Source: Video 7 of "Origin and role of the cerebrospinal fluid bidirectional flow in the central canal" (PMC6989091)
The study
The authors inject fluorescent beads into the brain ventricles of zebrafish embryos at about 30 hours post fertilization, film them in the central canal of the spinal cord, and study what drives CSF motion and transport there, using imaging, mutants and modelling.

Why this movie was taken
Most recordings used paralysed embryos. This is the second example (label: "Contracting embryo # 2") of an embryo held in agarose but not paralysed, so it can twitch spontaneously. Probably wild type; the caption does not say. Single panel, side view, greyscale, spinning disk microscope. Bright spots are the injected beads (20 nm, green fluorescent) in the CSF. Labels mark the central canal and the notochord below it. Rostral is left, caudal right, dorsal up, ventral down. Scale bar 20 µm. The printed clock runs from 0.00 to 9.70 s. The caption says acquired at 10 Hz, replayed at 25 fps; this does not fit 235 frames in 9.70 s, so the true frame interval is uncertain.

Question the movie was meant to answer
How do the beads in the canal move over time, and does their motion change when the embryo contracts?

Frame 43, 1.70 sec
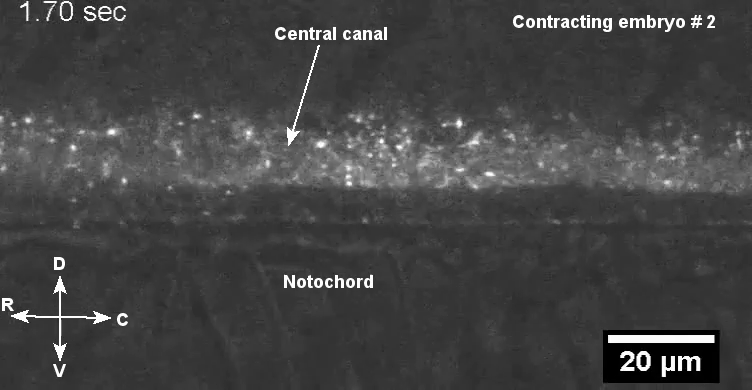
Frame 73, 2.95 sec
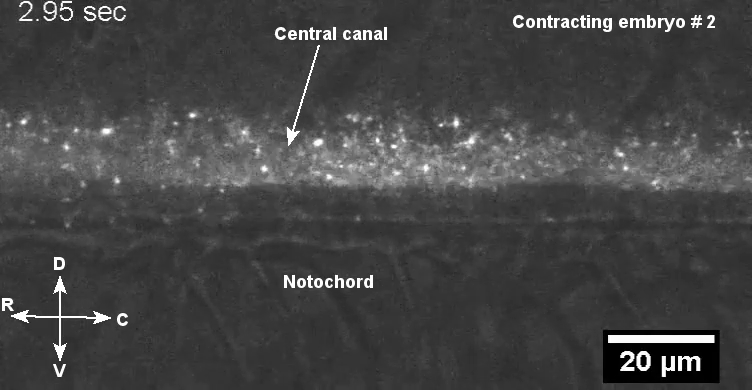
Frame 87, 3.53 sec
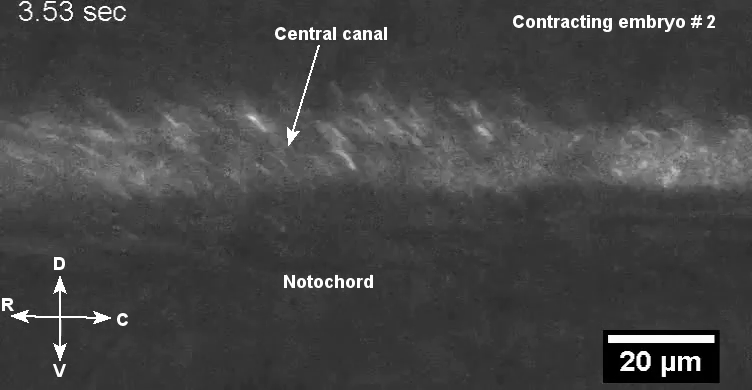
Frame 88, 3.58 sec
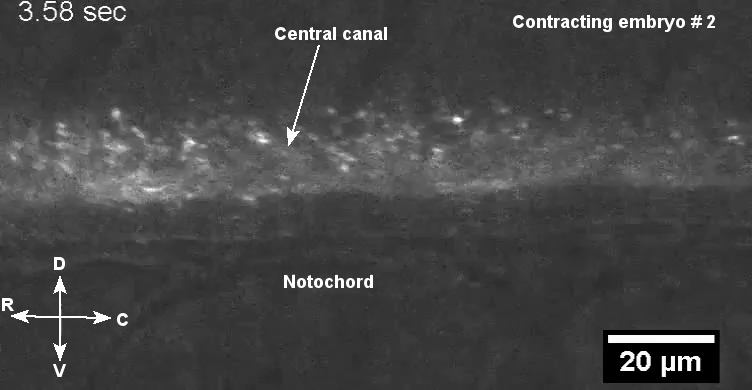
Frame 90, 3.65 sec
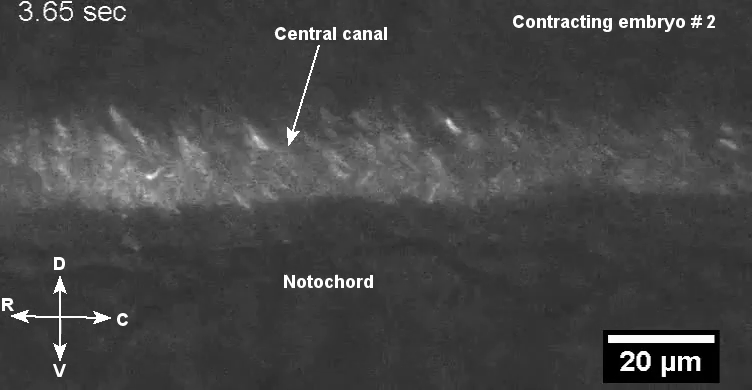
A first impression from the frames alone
CSF surges outlast the twitch, fading about as slowly as the tissue relaxes. Seen: after the trunk has nearly stopped, free beads still run 7-15 µm in about 0.3 s of printed clock. The surge mostly fades over about half a second while the fixed spots creep. Established: in a lumen under 10 µm tall, viscosity stops undriven water-like flow in far less than one frame, so inertia cannot carry the surge. Inference: a pressure source relaxes slowly, such as elastic refilling of squeezed canal or ventricles, or trunk muscle that stays tense out of view. The spot at the notochord border appears to recover over a similar few tenths of a second, so tissue viscoelasticity may set how long CSF flows. The decay could then report the compliance of the canal and ventricles.

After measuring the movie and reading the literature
Spinal fluid keeps flowing briefly after each twitch
After each of four twitches in one zebrafish embryo, fluid in the spinal canal kept running in one direction for roughly half a second; the paper already reports this after-flow, and whether slowly relaxing tissue drives it was not tested.

A zebrafish embryo of about 30 hours twitches spontaneously, and each twitch jolts the fluid in the canal of its spinal cord. The first reader saw beads run on after the body seemed still, and proposed that slowly relaxing tissue keeps pushing the fluid.

The cause was not tested, and cannot be with these movies: ventricles, muscle and full canal cross-section are out of view.

The after-flow itself is real in this embryo. Measured against the canal wall, mid-field flow 0.05-0.30 s after the twitch lay outside every quiet value of the same movie for 4 of 4 twitches: -11, +18, +28 and +19 µm/s against a quiet range of -2 to +7. It was near quiet by 0.40-0.65 s in 3 of 3 twitches that could be followed. Bead streaks of 7-15 µm are visible in kymographs. The clock appears right: its steps fit a 40 Hz series, Methods mention 40 Hz runs, and resting flow matches the paper. The caudal third does not show it consistently. Video 6, filmed at 10 Hz, gave a clear decaying surge after only 1 of 6 twitches. Video 1, without twitches, shows no comparable surges.

Fixed spots creep back meanwhile. Recoil constants are about 0.1-0.6 s and flow constants about 0.2-0.4 s, depending on method. They overlap, but three fitted twitches do not make them equal. Twitch 2 speaks against a match: recoil is mostly done in 0.05 s while flow continues. Direction also speaks against local recoil as the driver: the wall recoils rostrally 4 of 4 times, while flow goes rostral once and caudal three times.

Inertia cannot sustain flow in a 10 µm canal (established physics), so some drive persists. Ventricle volume change, canal squeeze and refill, or continuing weak muscle activity remain possible. Apparent canal height changes after some twitches, but a focus shift explains that equally well. About 0.5% of canal section over 1 mm would supply the surge (inference), below what can be seen.

The source paper already reports the core. It describes a decaying counter-flow, shows the notochord returning slowly, plots flow outlasting displacement (Figure 5), and attributes the flow to ventricle volume. Figure 6 and the reporting form add nothing on the decay. What remains is an inconclusive time comparison in one embryo. The finding is sound in substance, already in print, and its compliance reading needs fast imaging of ventricles and canal together.

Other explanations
1. Ventricle volume change (authors' view): fits; ventricles not filmed here. About 40% as the reservoir.
2. Canal squeeze and refill: apparent lumen height recovers after some twitches (Video 6 mid-region 7.1 to 8.1 µm, tau 0.53 ± 0.07 s; Video 7 twitch 4 10.6 to 9.6 µm, tau 0.21 ± 0.06 s). Against: many of the 30 region-by-twitch fits are unconstrained or near zero, the sign differs between movies and regions, brightness changes with height as in a focus shift, and the paper reports no diameter change. About 20%.
3. Weak muscle activity continuing through the surge and driving it: not excluded, because the wall is still moving; the first reader's own refuter therefore stays open. The creep is smooth and mostly monotonic, mildly against it. About 25%.
4. Artefact of clock, drift or dropped frames: rejected for the existence of the surge (wall alignment, within-movie quiet range).
5. Fluid inertia: excluded by established physics.
6. Faster cilia beating: unlikely; the surge runs one way across most rows and was rostral once.

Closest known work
Nearest: PMC6989091, the source (opened, read in part). Same: after-flow, its decay, slow notochord return, flow plotted against displacement, displaced-volume explanation. Left as new: only a 40 Hz time-constant comparison in one embryo, which is inconclusive.
PMC6143598 (opened at keyword passages): CSF-contacting neurons respond to spontaneous contractions; no post-twitch flow decay there.
PMC10617989 (opened at keyword passages): Reissner fibre relaxation after cutting at 3 dpf, not CSF flow after a twitch.
PMC4915066 (opened at keyword passages): CSF movement between ventricles; no twitch analysis there.
Olstad et al. 2018, cited by the source for contraction-driven ventricle flow and volume change: not found in two searches, not opened, so may be closer than the above.

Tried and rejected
Equality of flow and recoil times: not established. Estimates of flow tau differ up to 2.6-fold between methods; twitch 2 and the movie start cannot be fitted; several recoil fits for twitch 4 failed. Video 6 as a clear repeat: withdrawn after the quiet-window test; after its fifth twitch some rows run at -9 to -17 µm/s only 0.5-1.3 s later, opposite to a decay. Lumen height as proof of squeezing: rejected, focus-confounded. The first notochord band gave false zero motion because it held the printed label; replaced. One in six duplicated frames in Video 6 removed. Rostral third of Video 7 reads near zero, possibly out of focus. Immobile beads leak into velocity averages and bias them toward zero.

